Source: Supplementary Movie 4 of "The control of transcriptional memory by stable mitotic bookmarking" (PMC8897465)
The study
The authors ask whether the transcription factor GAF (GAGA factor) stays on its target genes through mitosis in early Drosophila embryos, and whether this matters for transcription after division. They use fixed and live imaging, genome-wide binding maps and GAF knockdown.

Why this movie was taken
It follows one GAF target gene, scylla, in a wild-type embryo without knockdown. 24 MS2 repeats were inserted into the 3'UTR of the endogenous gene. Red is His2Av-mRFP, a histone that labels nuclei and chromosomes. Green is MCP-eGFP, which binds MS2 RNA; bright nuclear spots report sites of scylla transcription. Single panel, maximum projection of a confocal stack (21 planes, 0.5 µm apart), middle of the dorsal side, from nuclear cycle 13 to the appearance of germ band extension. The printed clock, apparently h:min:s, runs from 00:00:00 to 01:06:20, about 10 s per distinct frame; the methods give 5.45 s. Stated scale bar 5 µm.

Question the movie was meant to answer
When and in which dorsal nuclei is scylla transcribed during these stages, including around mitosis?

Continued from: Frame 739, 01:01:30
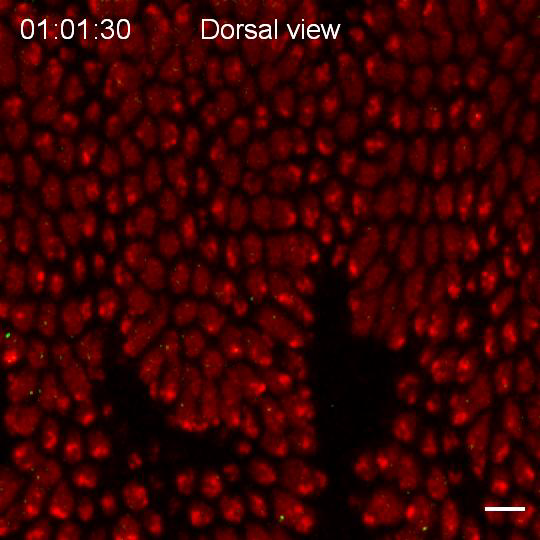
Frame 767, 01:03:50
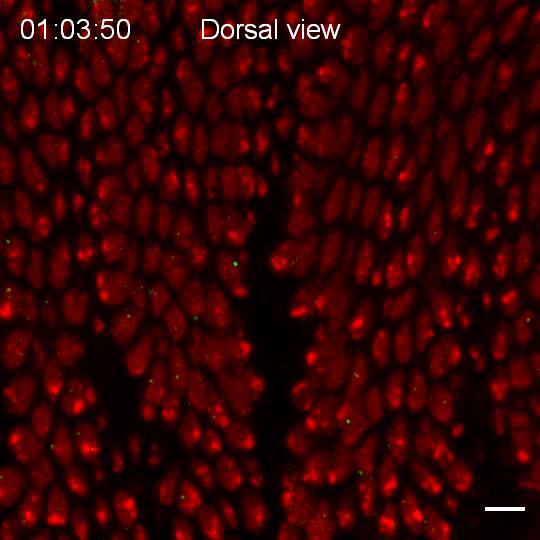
The dorsal epithelium is still being carried and squeezed sideways, and the right-hand furrow is closing into a long slit. Its right wall moves left by two and a half to three nuclear spacings, but its left wall by only one to two, so much of the opening narrows, at its middle to less than half its width. The furrow also reaches farther up, and the tongue of tissue to its left narrows by about a quarter. Upper nuclei continue upward by about two spacings, while those low on the right move slightly down, so the tissue stretches along the furrow as it is compressed across it. Embryo rolling could add to the shift, but this convergence points to compression or active infolding. A third nucleus-poor zone enters from the right at about 62:20 to 62:40 with nuclei beyond it, probably another fold or a dip below the imaged depth.

Scylla remains limited but not off, with roughly eight or nine lasting spots at a time. Two elongated nuclei by the right wall hold MCP-eGFP spots that travel with them for about a minute, so they are probably active loci. A strong spot in the left wall also follows its nucleus.

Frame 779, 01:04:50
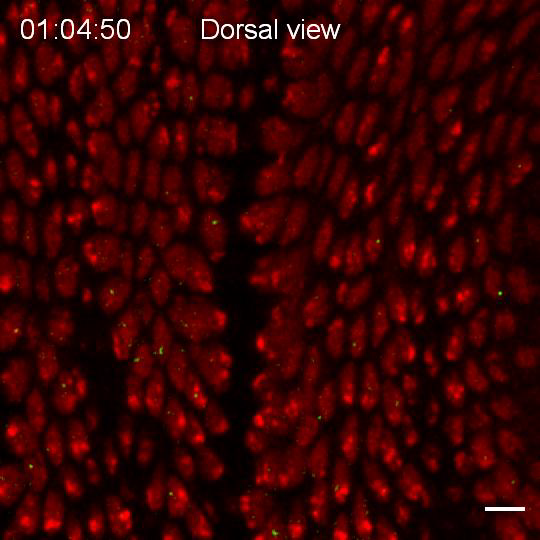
The dorsal epithelium keeps combining sideways convergence with stretching along the furrow. Nuclei on the right flank move left by roughly one to one and a half spacings, far-left nuclei much less. Nuclei beside the upper furrow move upward by more than a spacing, while those low on the right stay level or sink slightly. This resembles convergent extension, but pushing or pulling by neighbouring tissue could produce it without cell exchange, and no neighbour swaps are clear.

The right-hand furrow becomes a more even slit: its middle closes to roughly half its width, while it extends upward as small bridging nuclei disappear, probably below the imaged depth. The tongue narrows only slightly, so movement now mainly closes the furrow. The third nucleus-poor zone still contains small nuclei, favouring a shallow dip.

Scylla stays at a low level, with about ten lasting spots among some 250 nuclei. The left-wall MCP-eGFP spot flickers but travels with its elongated nucleus, supporting a genuinely active locus. The right-wall spot weakens by 01:04:30 and then becomes ambiguous; a new bright spot farther right appears only at the end.

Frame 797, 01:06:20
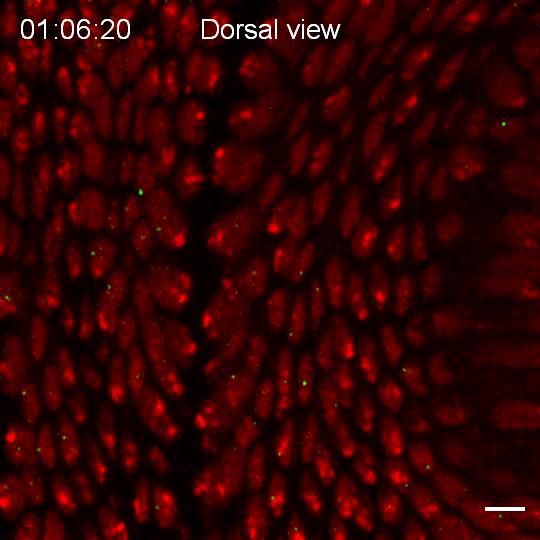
The dorsal epithelium is closing its folds while stretching along them. In the upper and middle furrow the right wall moves left about twice as far as the left wall, and the slit narrows to less than half its width there; lower down both walls move left together. The left furrow nearly fills with small nuclei. Upward movement is greatest beside the upper furrow, while nuclei low on the right move slightly down. A germ band extending from the right, compressing and stretching this tissue, fits, but neighbour exchange is still not evident.

From about 01:05:40, dim, side-on nuclei lying across the furrow's axis enter from the right. The tissue there probably slopes steeply, although fast movement may smear them; they could mark the edge of the advancing tissue.

Scylla persists as brief bursts in about a dozen nuclei at a time. A lower-left MCP-eGFP spot lasts about 40 s and then disappears, while a right-flank nucleus brightens around 01:06:00. The earlier far-right spot vanished within 10 s, so it remains unconfirmed. Over the whole movie, scylla peaked well before gastrulation, fell almost to nothing as folding began and then recovered slightly; mitotic memory remains untested without traced lineages.

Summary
Syncytial dorsal nuclei alternate between short interphases, when scylla can fire, and mitoses, when condensed chromosomes are silent. After the opening division, lasting MCP-eGFP spots at scylla appeared from about 5:20 to 5:50, spread to roughly a quarter of nuclei by about 9:00 and were gone by 10:10 as chromatin condensed. Mitosis 13 then swept across as a wave, ending near 12:30 in a central-left group. Nuclei swelled as they re-formed, and transcription restarted in a few by 15:30 to 16:30. It peaked at about 24:00 to 28:00, when a third to a half of nuclei were active at once and roughly three-quarters or more had been active at some time. It halved by about 34:00 and was nearly silent from about 43:00. Individual spots came and went, suggesting bursts. Meanwhile nuclei became angular and chromocentre-like His2Av patches sharpened, as expected during cellularization. From 51:20 the epithelium folded and slid, then shortened across the main furrow and stretched along it, probably driven partly by germ-band extension. Scylla was almost off as folding began, then recovered to about ten nuclei at a time.

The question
The movie largely answers when scylla fires: a brief phase in cycle 13 (about 5:30 to 10:00), none convincing through mitosis (10:10 to 13:40), and a longer cycle 14 phase that starts around 15:30, peaks at 24:00 to 28:00 and falls before gastrulation. A companion embryo viewed ventrally rises and falls at similar ages in cycle 14, so the decline is probably not just a depth effect. As to where, most nuclei take part out of step with each other, but those in the middle and lower field are active several times more often than those in the upper third from about 17:00 to 37:00. Depth may exaggerate this bias. The first cycle 14 spot came about 3.5 minutes after local anaphase, against more than five minutes in cycle 13. This fits faster restart, but a role for mitotically retained GAF, or mother-to-daughter memory, would need lineage tracing and comparison with GAF knockdown.

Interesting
First, two neighbouring nuclei, probably sisters still tethered after the opening division, shrank in cycle 13, formed no metaphase plates at mitosis 13 and vanished from the surface at 13:10, leaving a gap. Two bridged pairs from mitosis 13 then shrank and fragmented (12:30 to 30:40). A division error may thus doom nuclei either in the same interphase or at the next mitosis. I am fairly confident of their loss from the surface, less of its cause. Deeper stacks with a DNA-damage or centrosome marker, or loss of Chk2, would test this.

Second, nuclei moved away from the last-dividing group, then recoiled toward it (12:20 to 13:40). Spindle pushing against an elastic cortex could cause this. The motion is clear, the mechanism a guess. Nuclear tracking with labelled microtubules and actin, plus acute spindle or actin disruption, would test it.

Third, side-on nuclei at the furrow rim held scylla spots away from their chromocentre tips (from 57:20), and the slight late recovery involves many tilted nuclei. Scylla may sit basally, so shallow imaging could undercount it. My confidence is low from a few nuclei; DNA FISH with an envelope marker in deeper stacks would map its position.

